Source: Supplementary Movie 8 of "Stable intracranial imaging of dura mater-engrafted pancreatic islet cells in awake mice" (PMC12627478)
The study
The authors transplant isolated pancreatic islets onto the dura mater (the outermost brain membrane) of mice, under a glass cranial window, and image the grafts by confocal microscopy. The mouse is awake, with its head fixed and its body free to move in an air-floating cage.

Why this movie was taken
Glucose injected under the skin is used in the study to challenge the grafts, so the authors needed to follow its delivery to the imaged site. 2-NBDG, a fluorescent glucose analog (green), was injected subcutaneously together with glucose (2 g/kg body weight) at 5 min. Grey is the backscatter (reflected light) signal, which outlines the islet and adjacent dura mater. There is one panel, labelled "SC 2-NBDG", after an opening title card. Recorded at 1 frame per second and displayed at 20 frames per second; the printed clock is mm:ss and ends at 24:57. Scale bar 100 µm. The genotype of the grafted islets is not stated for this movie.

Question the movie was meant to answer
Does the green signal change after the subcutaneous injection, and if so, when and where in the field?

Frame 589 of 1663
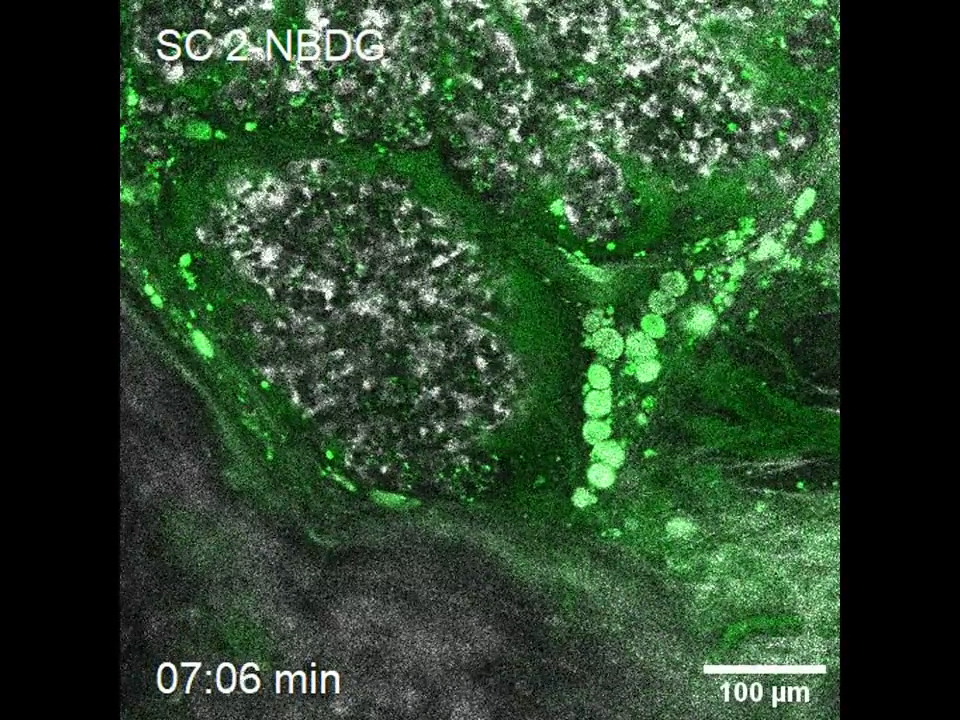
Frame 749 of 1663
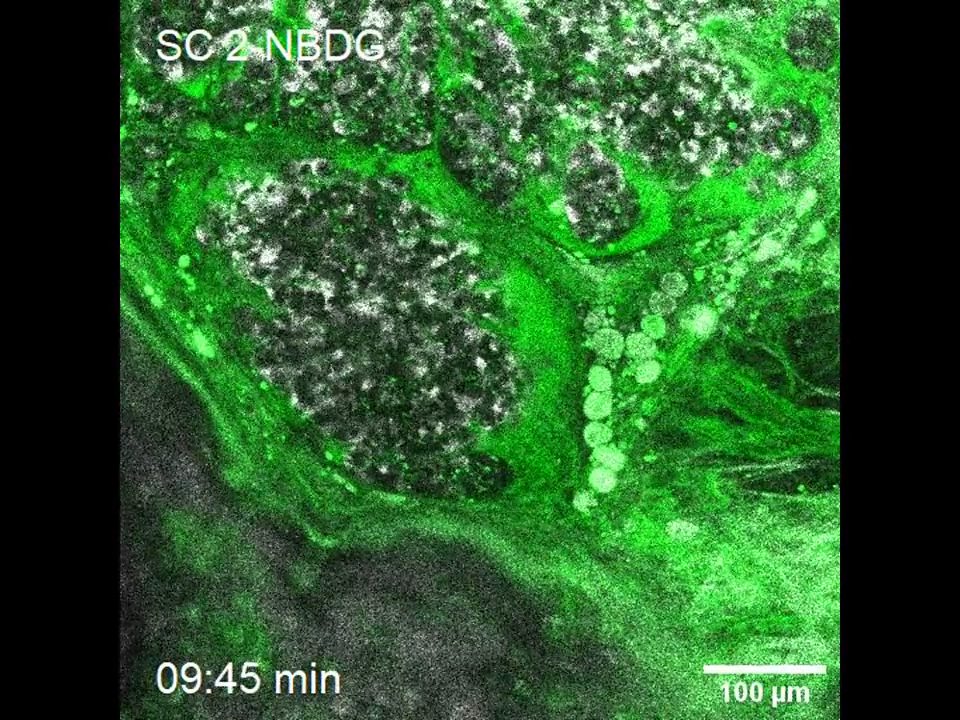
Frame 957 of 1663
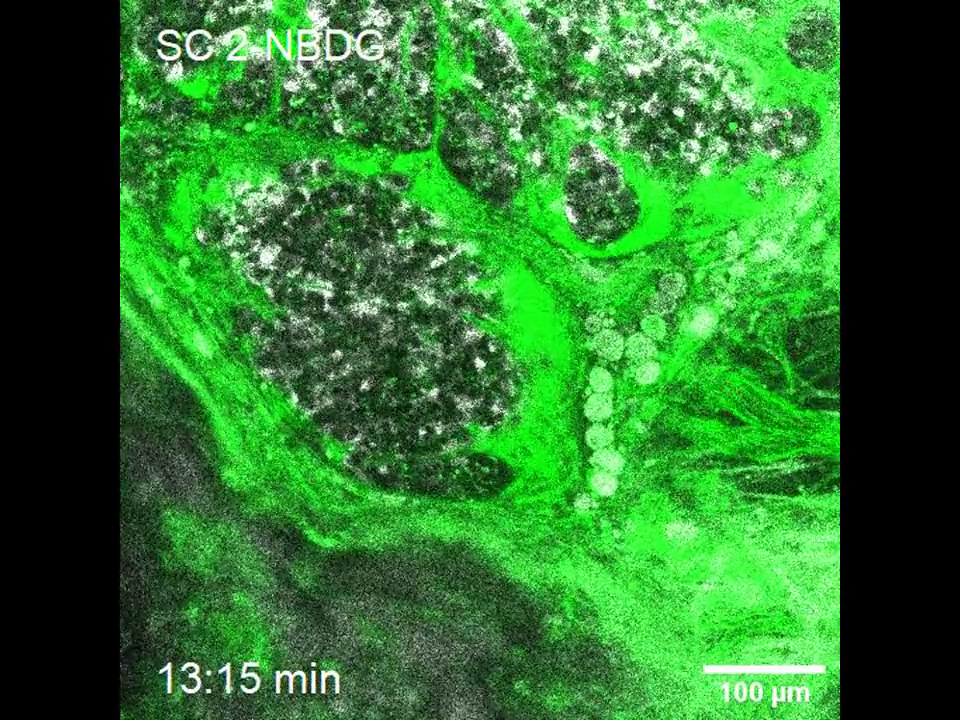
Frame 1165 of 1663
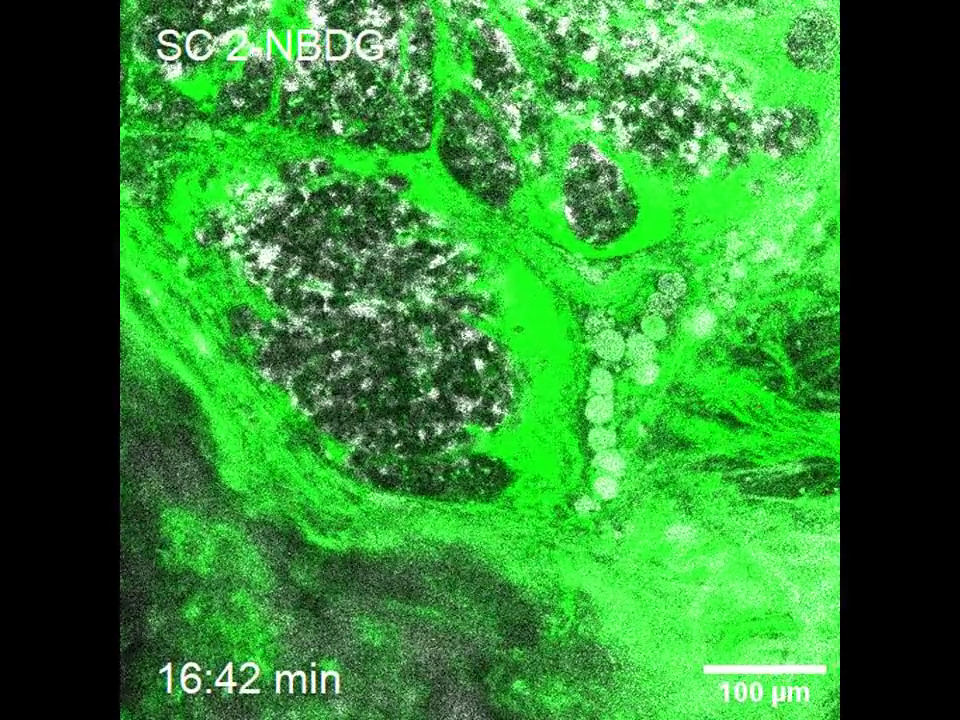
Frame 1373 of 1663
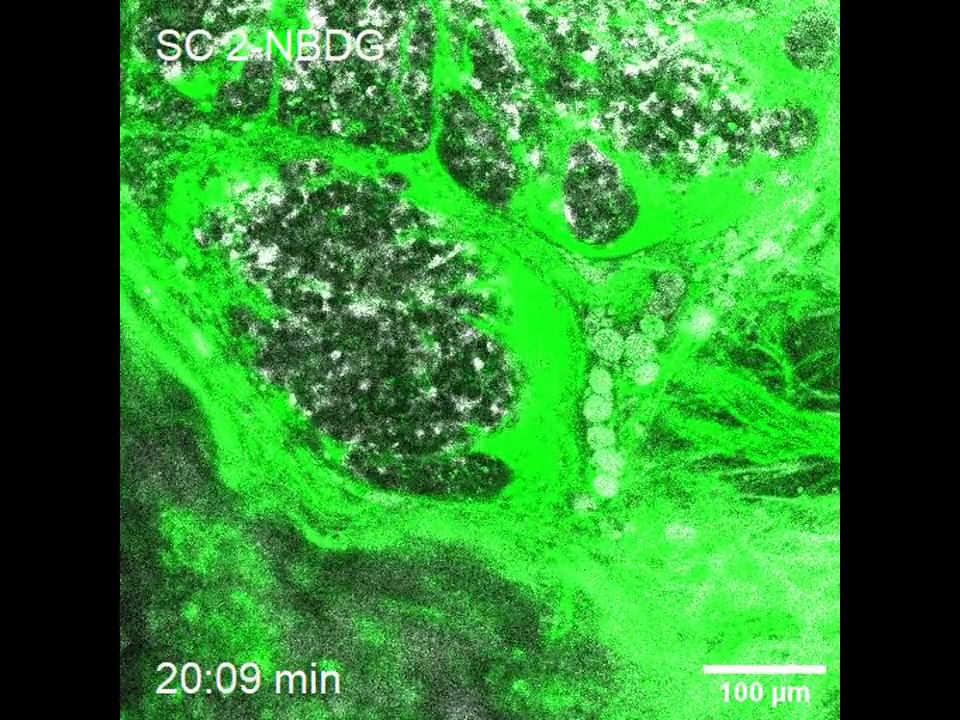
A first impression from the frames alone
Oval lobe behaves as a tracer-excluding block with no visible capillary filling for almost twenty minutes. Frames: the surrounding bands fill to the display limit while the lobe stays dark with a sharp edge. Its interior rises only weakly and, by the earlier notes, nearly equally beyond about 20 µm from the edge. No branching vessel network fills inside it at this depth. Established: revascularised islets normally contain dense fenestrated capillaries, and beta cells transport glucose rapidly. Inference: this lobe may be poorly perfused and supplied across its surface, or its cells may take up little 2-NBDG, or phosphorylated tracer may not accumulate. A surface-supplied lobe should show an inward gradient, and none is evident, so the flat rise could be out-of-focus light. The contrast matters because a graft bathed in tracer need not be sensing it evenly.

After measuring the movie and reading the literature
Islet graft stays dark amid glucose dye
In one movie of one mouse, a fluorescent sugar injected under the skin filled the tissue around a transplanted islet while the islet itself rose only about one sixth as much, and because the same paper shows blood-supplied islets looking just as dark after a small dextran tracer, the darkness does not by itself mean poor blood supply.

First, what cannot be settled: no inert dye, vessel label, depth stack or raw intensity exists for this lobe, so the cause of its darkness is untested.

What is seen is real. In one lobe, one movie and one mouse, the connective tissue around the islet fills with green 2-NBDG while the islet stays dim. With grey backscatter removed, the interior rises 0.15-0.16 as much as the band outside in 6 of 6 windows before the band clips, and 8 of 8 sectors of the interior rise less than the band beside them. Later ratios are spoiled by saturation.

The first reader's wording needs correction. The interior is not flat: there is a steep edge, then a shallow fall towards the centre. Tongues and a septum brighten late, partly under drift. Two of three other islet regions are as dim; the upper mass is clearly less so, at 0.37-0.52.

The inference about blood supply does not follow. Dural vessels do not stand out in these frames either, so a missing network in the lobe is uninformative. The lobe shows no lag behind the whole band, in a test that recovers planted lags of 6 s or more, but a small molecule would cross the lobe in tens of seconds (my estimate), so this does not test supply. Sectors beside brighter band are not brighter inside (Spearman 0.10 and -0.02, n=8), which argues weakly against both surface supply and sideways blur.

The paper gives the best comparison. In Fig. 3a, an islet whose capillaries are lit by 10 kDa dextran becomes a dark oval in bright dura by 12.8 min. Dextran does not use glucose transporters, so neither poor perfusion nor weak transport is needed for this look. Lower permeability of islet capillaries than dural vessels was measured in 5 islets. The ordinary account, little accessible fluid between packed cells beside leaky loose tissue, is favoured at about 60%; low cell accumulation (20%) and optics (12%) remain.

The dark oval is already printed in Fig. 6a, and the text speaks of dura and peri-graft region. The drawn ROI appears to ring the islet, so the curve labelled delivery 'to' islets describes the surround in this example. That is a caution for readers. The one open lead is the contrast with eye grafts, where 2-NBDG entered islet cells quickly; route, glucose load and display gain differ, so it is only a lead.

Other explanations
Rival 1. Low net cell accumulation of 2-NBDG (competition from co-injected glucose, low dose, two-way transport): about 20% as main cause, and it may add to the leading account. For: no cell-shaped bright filling by eye over 19 min. Against: no transport control; autofluorescence, backscatter and gain could hide modest filling.

Rival 2. Optics (out-of-focus light makes most of the lobe's rise, or scattering dims it): about 12% as main cause, likely a contributor. For: zero lag, steep fall in the first 12 µm. Against: sideways blur from the adjacent band should make sectors beside a brighter band brighter, and they are not: 8 sectors, Spearman 0.10 (p=0.82) for the 4-12 µm edge and -0.02 (p=0.96) for the 12-45 µm interior. With n=8 this is weak, and it does not exclude light from above or below.

Rival 3. Poor perfusion with supply across the surface: about 5%. For: no network seen; shallow inward slope. Against: no sector relation to the adjacent band; grafts are vascularised from week 1 (about 8% of beta-cell volume) to about 30% by week 10, though this graft's age and vessels are not given. Zero lag does not test it: at an assumed 150 µm²/s, 70 µm takes about 16 s (my estimate).

Rival 4. Pure display clipping: about 3%. The low ratio is there from first rise, before clipping.

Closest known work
Nearest: PMC12627478 (source; opened). Same: the dark oval is printed in Fig. 6a, and dark islets with 10 kDa dextran in Fig. 3a. Differs: interior 2-NBDG is not plotted. Left as new: only the number (interior about 0.15 of the surround, 1 lobe) and the ROI caution.

Nearest outside it: PMC7695455 (opened at passages). Same: 2-NBDG in transplanted islets in living mice, normalised to fluid outside the graft. Differs: eye chamber; reports rapid transport into islet cells from intra-islet capillaries, shown at 3 and 60 s after injection. Here no cell filling is evident, with s.c. route and co-injected glucose.

PMC7116014 (opened at passages): 2-NBDG is a validated GLUT2 substrate in Cos1 and MIN6 cells.
PMC8341626 (opened at passages): cell-impermeable dyes in extracellular space make cells appear dark in marrow and lymph node; other tissue and dyes.
PMC8142941 (opened): no relevant tracer data found.
PMC3799786 (searched words not found; abstract only): delivery-limited 2-NBDG uptake in tumours.

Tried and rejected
- Late ratio as a kinetic measure: rejected, 32% of band pixels clip.
- Half-rise time (lobe frame 832, band 739) as delay: rejected, clipping shortens the band value; the fit before clipping gives lag 0.
- Later detected onset in the lobe (514-526, band 490): rejected as a lag, because a weaker signal crosses threshold later.
- Missing network as evidence of no vessels: rejected, dural vessels do not appear either.
- Absence of an inward gradient as a test of surface supply: rejected twice, since a shallow gradient exists and diffusion would flatten it (estimate).
- Uniform sideways blur from the band: not supported by 8 sectors. The deep dura zone also follows a later curve (lag 57 s).
- 'All other islets are dim': narrowed to 2 of 3.
- Spread of smoothed green as a vessel score: not usable. Movie 1, with visible capillaries, gives 90th percentile/median 2.6, Movie 8 lobe 2.0-2.2, inflated by septum, edge and drift.
- Late bright streaks as new capillaries: not accepted because of drift.
- Two scripts failed and were rerun.

